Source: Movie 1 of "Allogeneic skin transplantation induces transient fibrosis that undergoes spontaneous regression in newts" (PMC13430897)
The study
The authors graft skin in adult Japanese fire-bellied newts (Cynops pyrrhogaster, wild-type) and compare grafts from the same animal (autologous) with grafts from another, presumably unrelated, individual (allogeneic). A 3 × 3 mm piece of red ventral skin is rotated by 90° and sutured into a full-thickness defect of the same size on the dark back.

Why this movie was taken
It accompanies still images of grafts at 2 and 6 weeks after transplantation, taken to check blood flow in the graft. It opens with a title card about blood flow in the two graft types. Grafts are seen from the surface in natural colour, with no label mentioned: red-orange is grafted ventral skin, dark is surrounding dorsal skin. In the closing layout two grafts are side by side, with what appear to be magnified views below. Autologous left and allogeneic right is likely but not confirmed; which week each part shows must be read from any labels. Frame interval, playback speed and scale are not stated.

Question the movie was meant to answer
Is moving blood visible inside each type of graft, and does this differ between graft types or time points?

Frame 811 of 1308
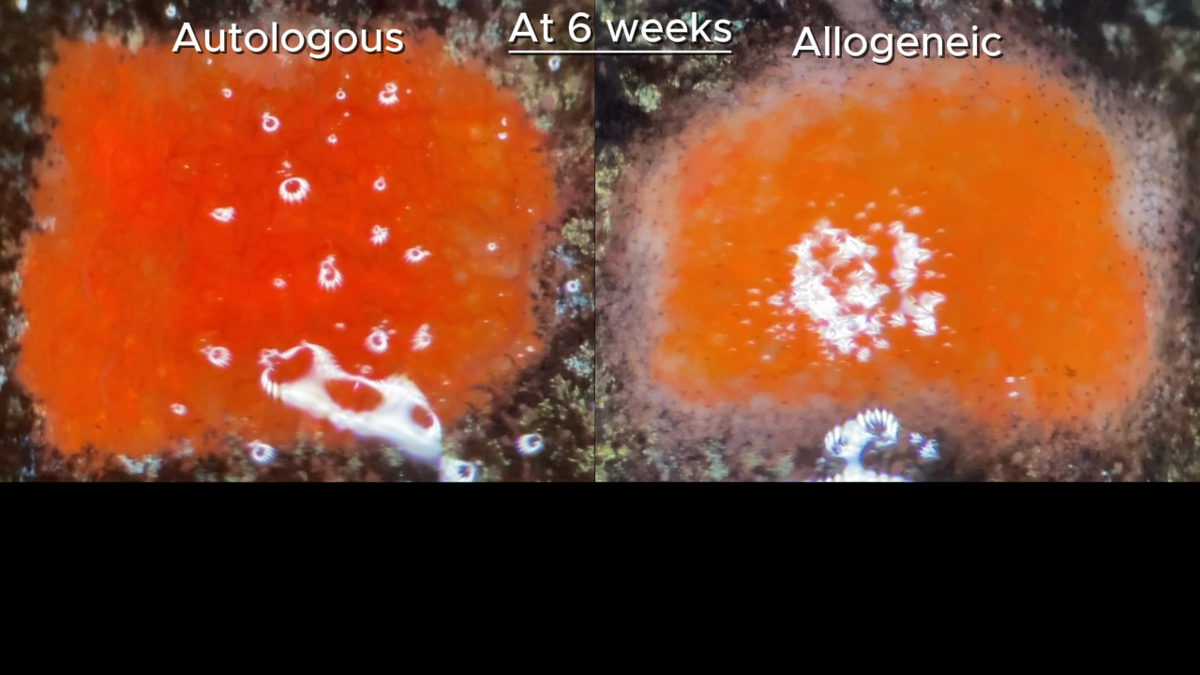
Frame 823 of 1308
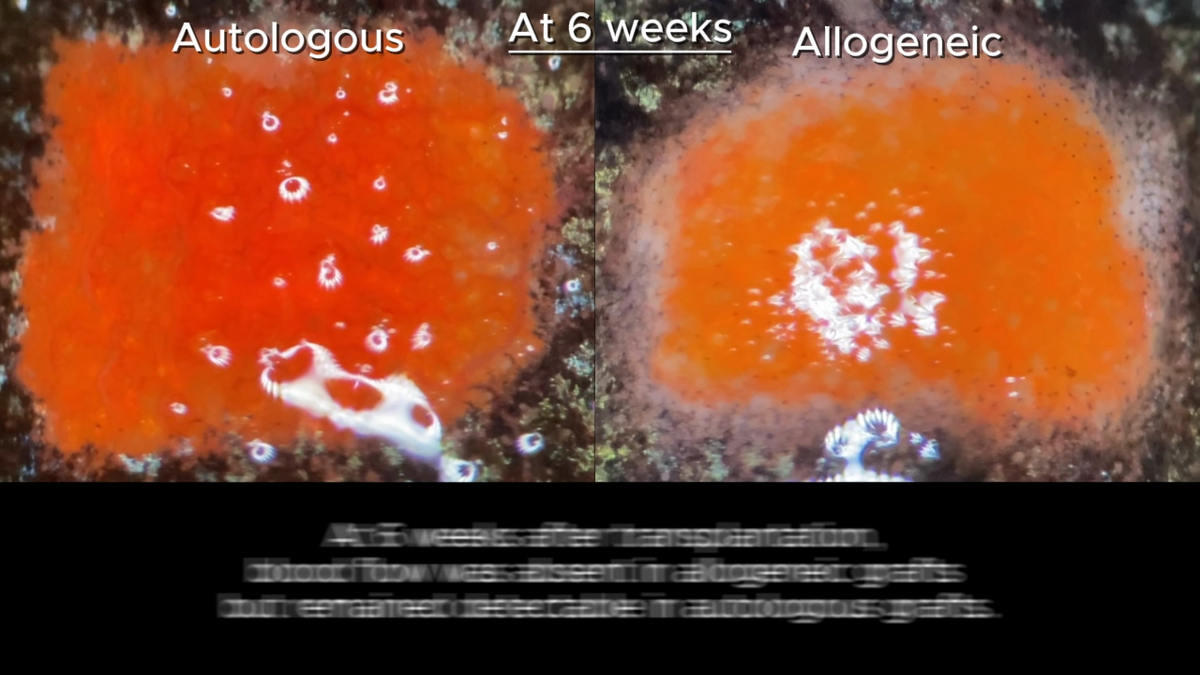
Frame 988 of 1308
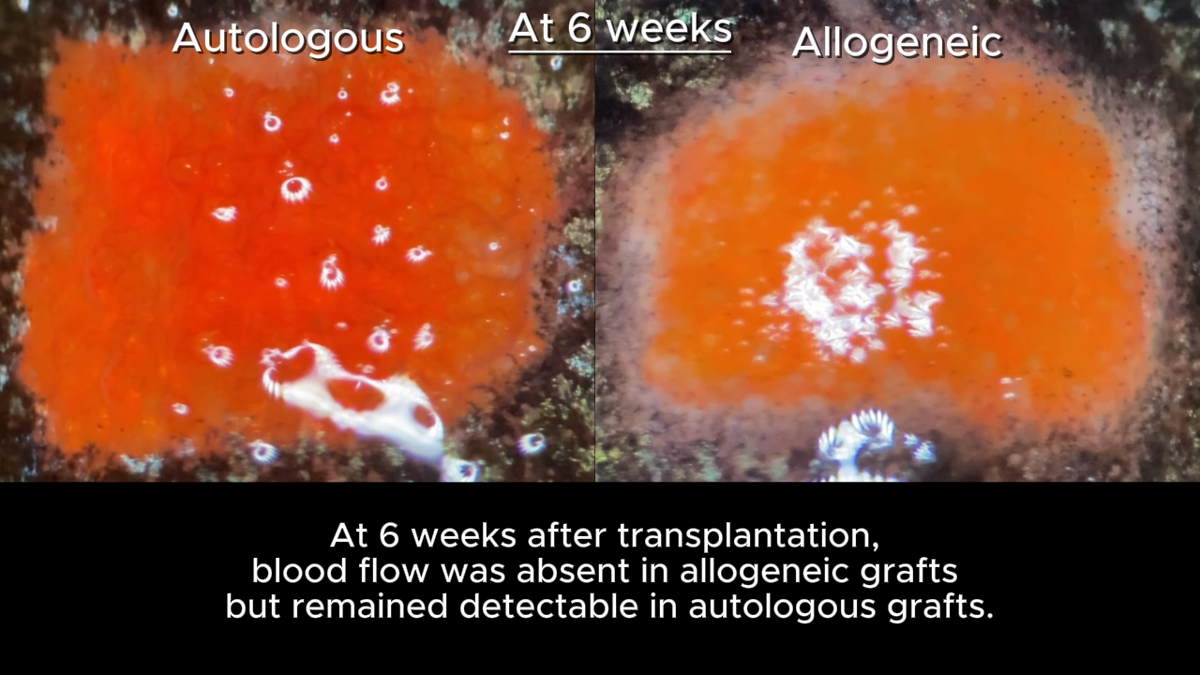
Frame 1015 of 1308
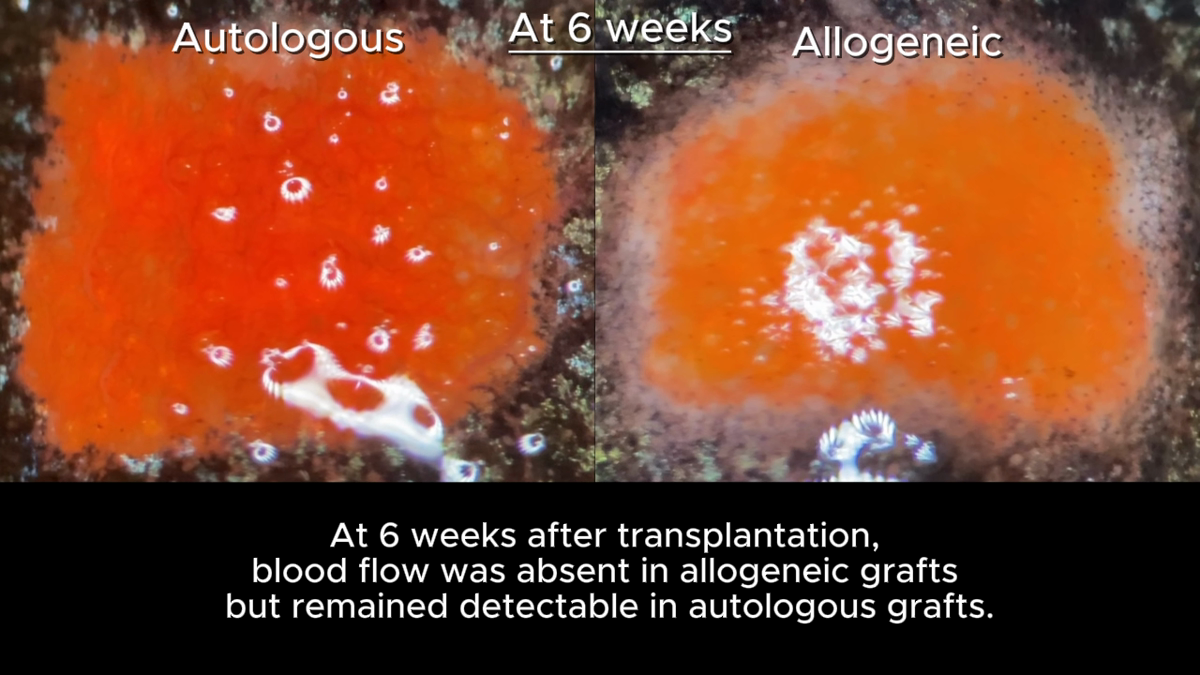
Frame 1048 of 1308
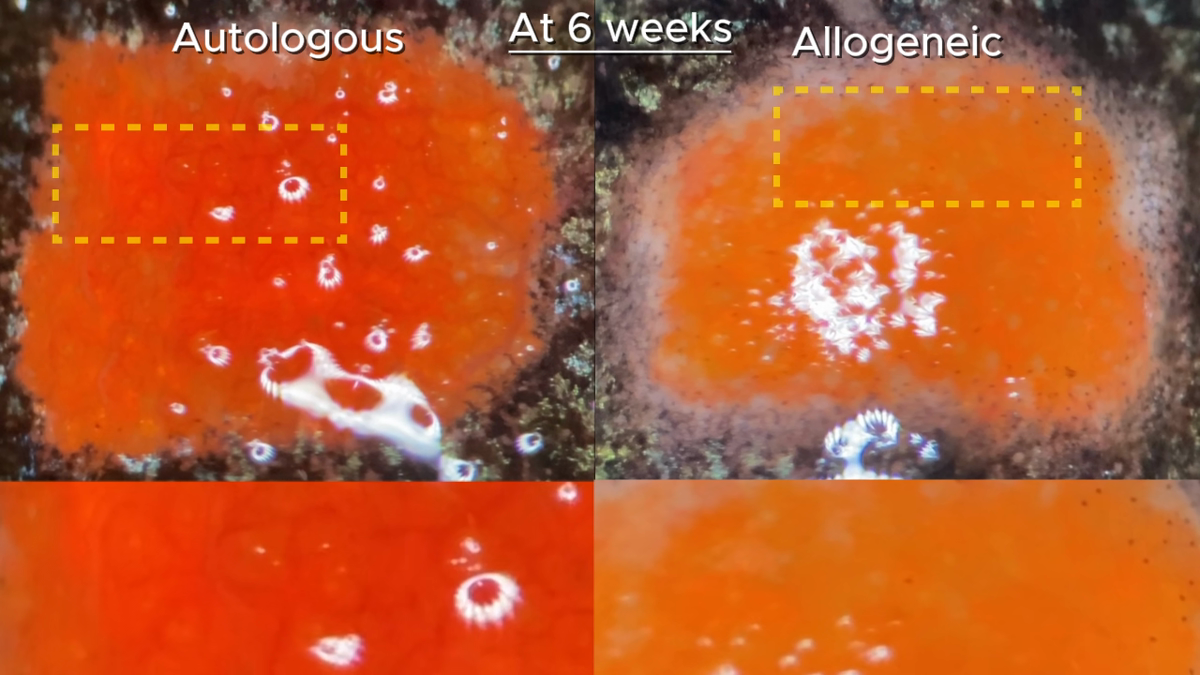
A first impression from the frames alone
Donor pigmented tissue outlasts detectable circulation in the allogeneic graft. Seen: the 6-week allogeneic graft keeps a broad ventral pigment field without blackening. No directed movement was found in any of the 43 segments examined earlier, against 12 of 56 moving consistently in the autologous graft. Known: loss of circulation and pigment-cell destruction are both used as signs of amphibian graft rejection, and amphibian skin can exchange oxygen across its surface. Inference: vessels and pigment cells may be lost in two stages, with donor endothelium failing first and pigment cells persisting on diffusion and surface oxygen. The pigment may instead sit in cells that are dying or already dead, so retained colour need not mean living tissue.

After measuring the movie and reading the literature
Newt graft keeps colour after visible flow stops
In the one newt skin graft from another animal filmed at six weeks, the centre is still orange although no flow could be detected in it, the rim has already lost its colour, and the paper itself reports both facts.

Skin moved between unrelated newts is not shed as in a mammal. The question is whether a graft's colour outlives its blood supply, and whether that reveals two stages of rejection.

The tests that would decide the two-stage idea cannot be run on this movie. There is no vessel or pigment-cell stain, no cell-death marker, no oxygen test, and no flow recording between weeks 2 and 6. The cellular account is untested.

What is seen concerns one allograft. After registering each graft and removing residual motion, I mapped frame-to-frame flicker, which moving blood produces. Branching networks appear in 3 of 3 other grafts and in 0 of 1 six-week allografts, with split-half agreement of 0.62-0.66 against 0.29. With equal frame numbers, 41 of 58 tiles in the other grafts exceed r 0.45 against 1 of 33 in the allograft, and 0 of 12 in its interior.

Sensitivity limits this. Autograft flow planted into the allograft was recovered over the whole field at 75-100% strength, but missed at 25% or under 4-pixel blur. Tile by tile, even full-strength flow was recovered in only 5/11, 3/11 and 2/12 tiles. The allograft interior is also softer, by an amount equal to about 1.3-1.6 pixels of blur. Brisk shallow flow like the autograft's is probably missing; weak or buried flow is not excluded.

The centre is orange and not blackened, but a pale rim has already lost its colour. In the paper's plot (allogeneic n=9), colour falls from about week 4, to near 62% at week 6 and a few per cent at week 8. Pigment loss thus begins inside the window in which flow was not sampled, and the order of events cannot be read. Colour is lost at the edge, where the movie's caption reports the last flow, though I could not confirm flow there. That fits edge-inward replacement by host skin at least as well as pigment cells surviving after vessel failure.

The paper states vascular integration, then loss of detectable perfusion, then remodelling, shows this pair in Fig 1B, and plots red area in Fig 1D. A second cohort repeats the colour loss. The authors do not claim donor-cell viability. The nearest outside paper opened, PMC8533417, reports loss of adult newt skin allografts without perfusion data; the 2011 study it cites was not read. Mouse airway allografts also lose perfusion (PMC5976734).

Verdict: colour without detectable flow holds in one graft of one, and is already in the source paper. Only the spatial remark is left, at low probability.

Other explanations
1. Flow persists but is weak, slow or hidden by thickened tissue. For: planted flow at 25%, or blurred 4 px, is missed; tile recovery is only 2-5 of 11-12 even at full strength, and the interior is softer by roughly 1.3-1.6 px; allografts are thickened at 4 weeks (Fig 1G). Against: 2-px blurred flow at full strength is still seen in the whole-field measure. Small dark spots are sharp (median 6 px), but these are mainly near the rim; the 13 inner ones have median 10.5 px, so they do not prove the interior is in sharp focus. About 0.3.
2. Flow temporarily low in this animal (anaesthesia, stasis). For: 1 graft, 1 recording, no animal count for flow in the paper. Against: the authors state absence for allogeneic grafts generally. About 0.1.
3. Colour sits in dead or dying cells or as residual pigment. For: the authors say donor-cell viability is not shown. Nothing here tests it. About 0.4; compatible with the best account.
4. Endothelium fails first and pigment cells live on surface oxygen (the reader's reading). For: orange centre without detectable flow in 1 of 1; rejecting mouse airway allografts become ischaemic (PMC5976734). Against: order unresolved, colour lost from the rim. About 0.2.
5. Host skin overgrowth replaces or masks colour independently of blood supply. For: the authors describe host pigmented skin covering the graft; the halo carries black spots. About 0.35 as a contributor.
These overlap and do not sum to one.

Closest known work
Nearest: PMC13430897 (source, opened): the same observation in text, Fig 1B-D and Movie 1. Left as new: only the spatial remark that colour is lost at the rim and kept in the flowless centre, and the untested cell-type order.
PMC8533417 (opened): adult newt skin allografts 'dissolved and disappeared', attributed to probable rejection, citing Kinefuchi et al. 2011 on chronic newt allo-skin rejection. Same: loss of newt allografts. Different: no perfusion data. Kinefuchi 2011 was not found and not read; it may already describe circulation and pigment in newt grafts.
PMC5976734 (opened, passages): mouse airway allografts reperfuse by day 4, then are hypoxic and ischaemic at days 9-14; syngrafts stay perfused. Same: gain then loss of supply only in allografts. Different: mammal, airway, no pigment.

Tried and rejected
Splices: jump at frame 301 in the 2-week clips and unsteady frames 913-973 in the 6-week allograft; steady earlier stretches used. Jitter of fixed texture as the cause of the networks: removed by local regression, networks survive. Red saturation: no core pixels at R>=250; green used. Unequal frame numbers (37 against 30): contrast persists with 30 in all. Rim flow: outer-ring allograft tiles median r 0.28, inner 0.33, so no excess at the rim; the slight rise at the right end of the inset (r 0.43) coincides with black spots. My earlier statement that the whole allograft surface is in focus was withdrawn: interior spots are too few and broad, and the interior is softer. A check failed on a library argument and was repeated. Literature searches 11, 12, 16-18, 25-28 and 31 returned no paper scoring perfusion in amphibian skin allografts.

